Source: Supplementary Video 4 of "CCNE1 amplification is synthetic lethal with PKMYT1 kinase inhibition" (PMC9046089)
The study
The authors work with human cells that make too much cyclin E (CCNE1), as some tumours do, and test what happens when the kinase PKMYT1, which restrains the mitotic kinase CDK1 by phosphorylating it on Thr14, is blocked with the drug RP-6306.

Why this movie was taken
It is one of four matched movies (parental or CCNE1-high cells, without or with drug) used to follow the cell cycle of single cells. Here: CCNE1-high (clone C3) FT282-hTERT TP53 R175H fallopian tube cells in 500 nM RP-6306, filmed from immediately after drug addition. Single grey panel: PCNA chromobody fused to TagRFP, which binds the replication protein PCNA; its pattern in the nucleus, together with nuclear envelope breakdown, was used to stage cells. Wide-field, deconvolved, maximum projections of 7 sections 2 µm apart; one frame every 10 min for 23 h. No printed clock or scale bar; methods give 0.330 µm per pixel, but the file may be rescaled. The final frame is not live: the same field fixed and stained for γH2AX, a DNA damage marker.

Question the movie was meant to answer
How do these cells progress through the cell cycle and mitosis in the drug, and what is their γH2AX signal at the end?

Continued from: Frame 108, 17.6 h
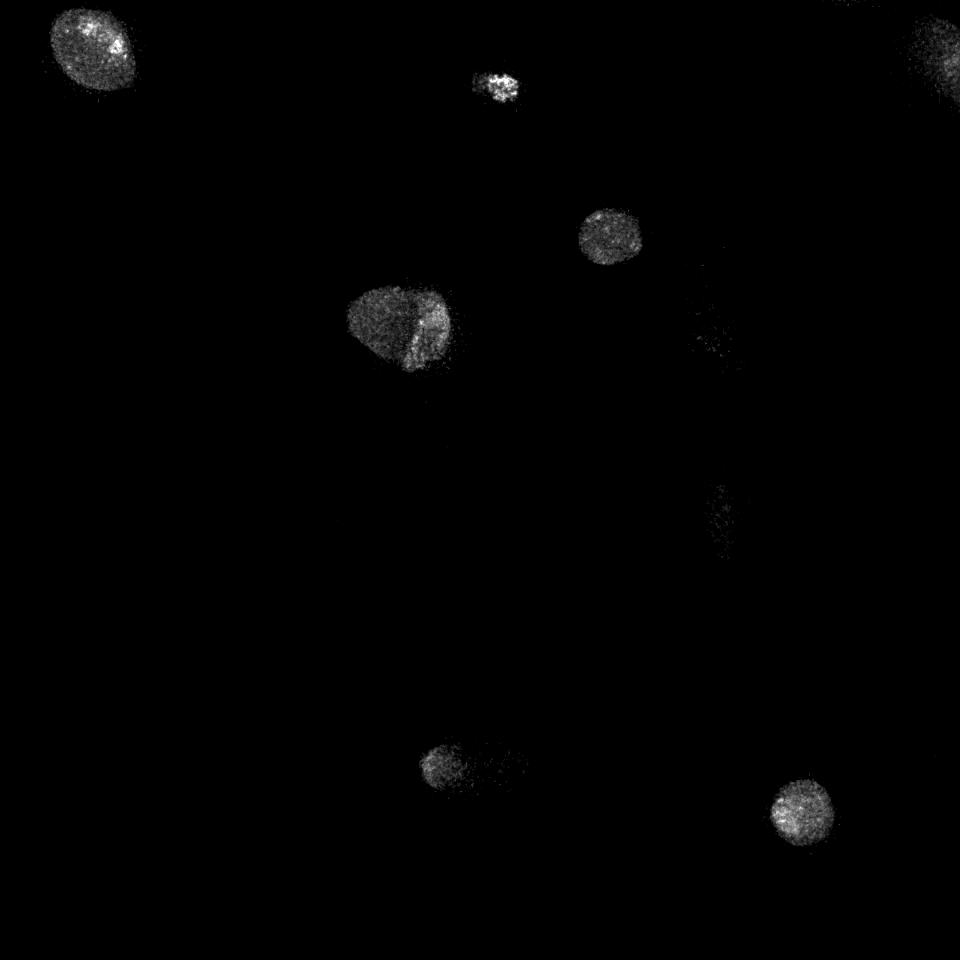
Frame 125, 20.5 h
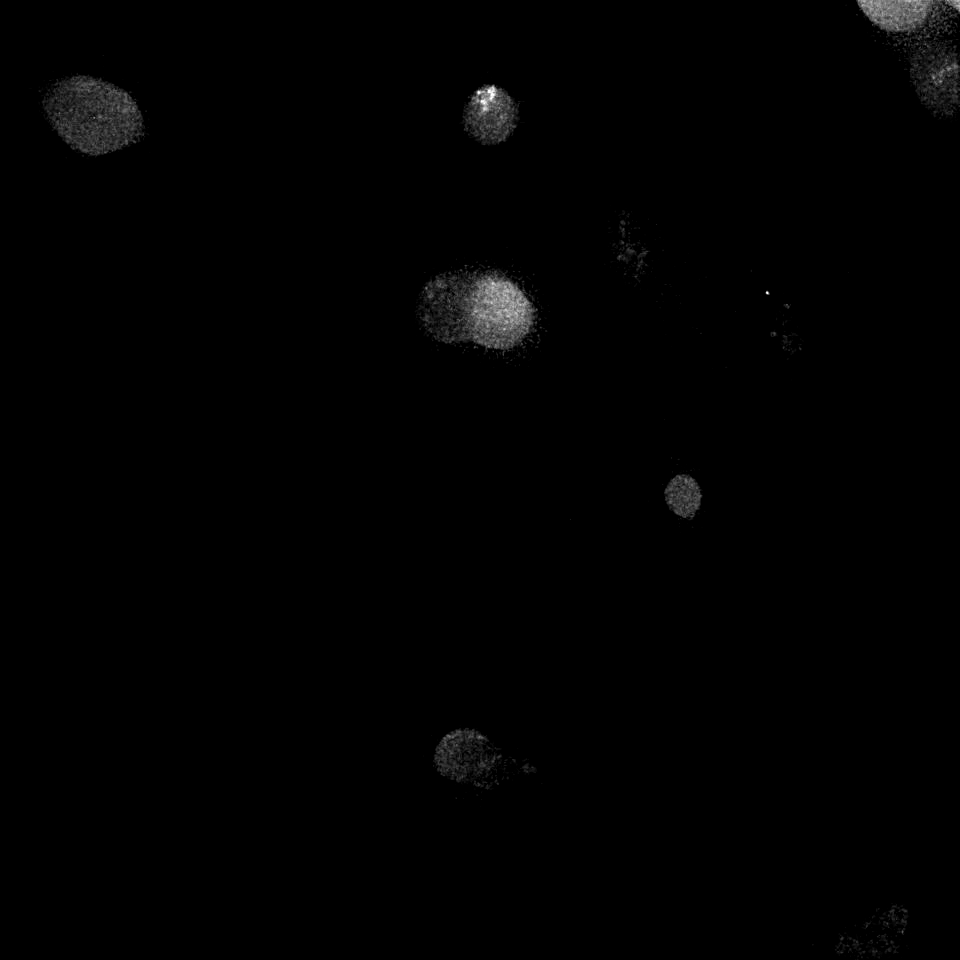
The upper cell appears to enter mitosis a fourth time. It holds dense PCNA foci for about three hours, then by 20.2 h has released reporter around a remaining clump in a rounder cell. That short gap between slippage and re-entry fits cyclin E driving replication while CDK1 lacks its Thr14 brake. The upper-left cell's patched oval resolves into several textured bodies, then by 20.5 h into one large, even outline, probably its multiple nuclei breaking down together.

The central pair's brighter partner flattens against its neighbour, showing PCNA foci to 19.5 h, then rounds with even reporter by 20.0 h. Because the dimmer partner does not change with it, they are probably separate cells. The once-blebbing cell rounds again at about 19.3 h, its ninth rounding since 5.1 h, then fades to a faint patch.

The lower-right cell dims to speckles by 19.1 h without dividing. One nearly vanished right-hand cell rounds up again by 18.1 h, arguing against lysis there, then shrinks to a small smooth body, either a nucleus or a dying cell. In the lowest pair one cell rounds from 19.7 h while its partner is reduced to small focus-bearing bodies beside it, again unsynchronised and without division.

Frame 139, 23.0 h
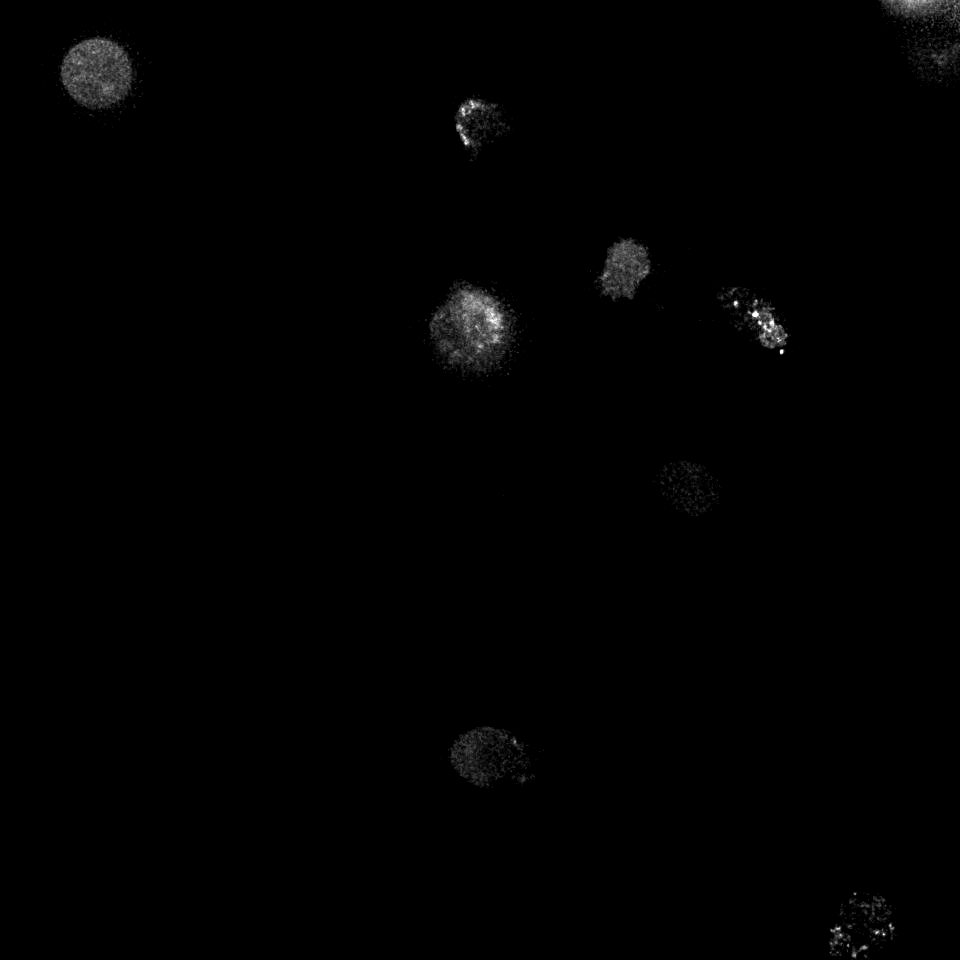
Undivided cells are reloading PCNA onto abnormal nuclei, so the slippage cycle continues without a clean division. The upper cell's reporter evens out by 21.1 h and it blebs; a bright PCNA cap appears by 21.8 h and opens into a rim of foci along one side. That fourth apparent mitosis lasted little more than an hour, against about three and a half for its first, and clamps return quickly for replication or repair. The far-right cell gathers dense foci on several small bodies, as expected of micronuclei, arguing against lysis; the lower-right cell's speckles become foci too.

The once-blebbing cell, nearly lost at 20.9 h, rounds up by 21.8 h, then turns ragged, probably blebbing. The upper-left cell dims and becomes patchy by 21.8 h, then rounds evenly again, so exit and re-entry or an unstable arrest could explain it. The small smooth body fades, recovers and dims, weakening my nucleus-or-death reading. The central pair's border blurs into one round, patchy outline, so my separate-cells call is uncertain again.

This is the last living frame and still reports PCNA, so it says where clamps sit, not how much DNA is damaged.

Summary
Cyclin E/CDK2 drives DNA replication, while PKMYT1 and WEE1 normally restrain CDK1 until copying ends. With PKMYT1 blocked, most cells here entered mitosis while PCNA was still on replicating DNA. Times count from the first frame described, 70 min into filming. At 0 h nearly every nucleus held replication foci. The one mitotic cell had entered from a smooth, G2-like nucleus, and it alone divided normally, within about 40 minutes. Three foci-bearing nuclei broke down by 0.7 h, another by 1.2 h and the central one at 3.2 h. The two daughters of the normal division, already in S phase, followed at 3.9 h, and three more cells by 5.8 h. PCNA-bearing clumps remained in the rounding cells, then usually dispersed.

These mitoses failed. Cells stayed round for one to several hours, blebbed, then spread undivided. The right-hand cell formed a metaphase-like bar and cleaved, but its two products shared one round cell by 13.0 h. Re-formed nuclei were clumped or multiple. Many reloaded PCNA and broke down again; the upper cell appeared to enter mitosis four times (1.2, 10.5, 14.2 and 20.2 h). Death was rarely certain.

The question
The movie answers it well. Entry with PCNA still concentrated is clear at 0.2–0.4, 3.0–3.2 and 5.3–5.8 h, and meets the published definition of premature mitosis, envelope breakdown in a cell with PCNA puncta (PMC11962063). Prolonged arrest is well supported in the central cell (3.2 to about 7 h), and undivided exit in the upper cell (4.4–5.3 h). In the matched movies of CCNE1-high cells without drug and parental cells in drug, the mitoses that could be followed came after foci were lost and split in two within roughly 20–40 min. The failure thus needs both high cyclin E and the drug, as far as four fields can show.

The fixed frame after 23.0 h shows strong γH2AX in most cells, filling whole nuclei, lobes and many small fragments rather than forming discrete foci. The upper-left, upper, central, lowest and small right-hand cells can be matched to it after a field shift; the once-blebbing cell cannot. Mean signal over stained nuclei is about twice that in parental cells with or without drug, which show separate foci, and CCNE1-high cells without drug are weaker still. Equal display scaling is assumed. Pan-nuclear γH2AX fits massive breakage after premature mitosis; CDK1 that cannot be inhibited by phosphorylation likewise fragments chromosomes in S phase (PMC6756125). Apoptosis could add to it, and the stain does not say when the damage arose.

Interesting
1. The once-blebbing cell rounded and flattened nine times between 5.1 and 19.5 h, about every 100 minutes, with PCNA patches between the later roundings. No other measured cell was so regular. With Wee1/Myt1 braking weak, the Xenopus embryo's CDK1 circuit runs as a faster, clock-like oscillator (PMC3921120); this may be a human counterpart. The rhythm is certain, its cause a guess, because cortical contraction alone could pulse. Image a CDK1 sensor and cyclin B, and test WEE1 or Rho-kinase inhibitors.

2. PCNA leaves chromatin at different rates after breakdown: 10–20 minutes in the formerly lobed nucleus, half an hour centrally, over an hour in the lowest pair. Cells may differ in unfinished replication. The spread is moderately certain, its cause a guess; pulse EdU before entry and co-image ATAD5, which unloads PCNA (PMC11563871).

3. Nuclear bodies that appear to share one cell differ: those of the upper-left cell load PCNA unequally at 8.6 h, and in the fixed lower-right cell one body is much brighter for γH2AX than its neighbours. Micronuclei may differ in import, replication and breakage. Confidence is moderate for the inequality and low for a link; follow lamin, EdU and γH2AX in the same micronuclei.

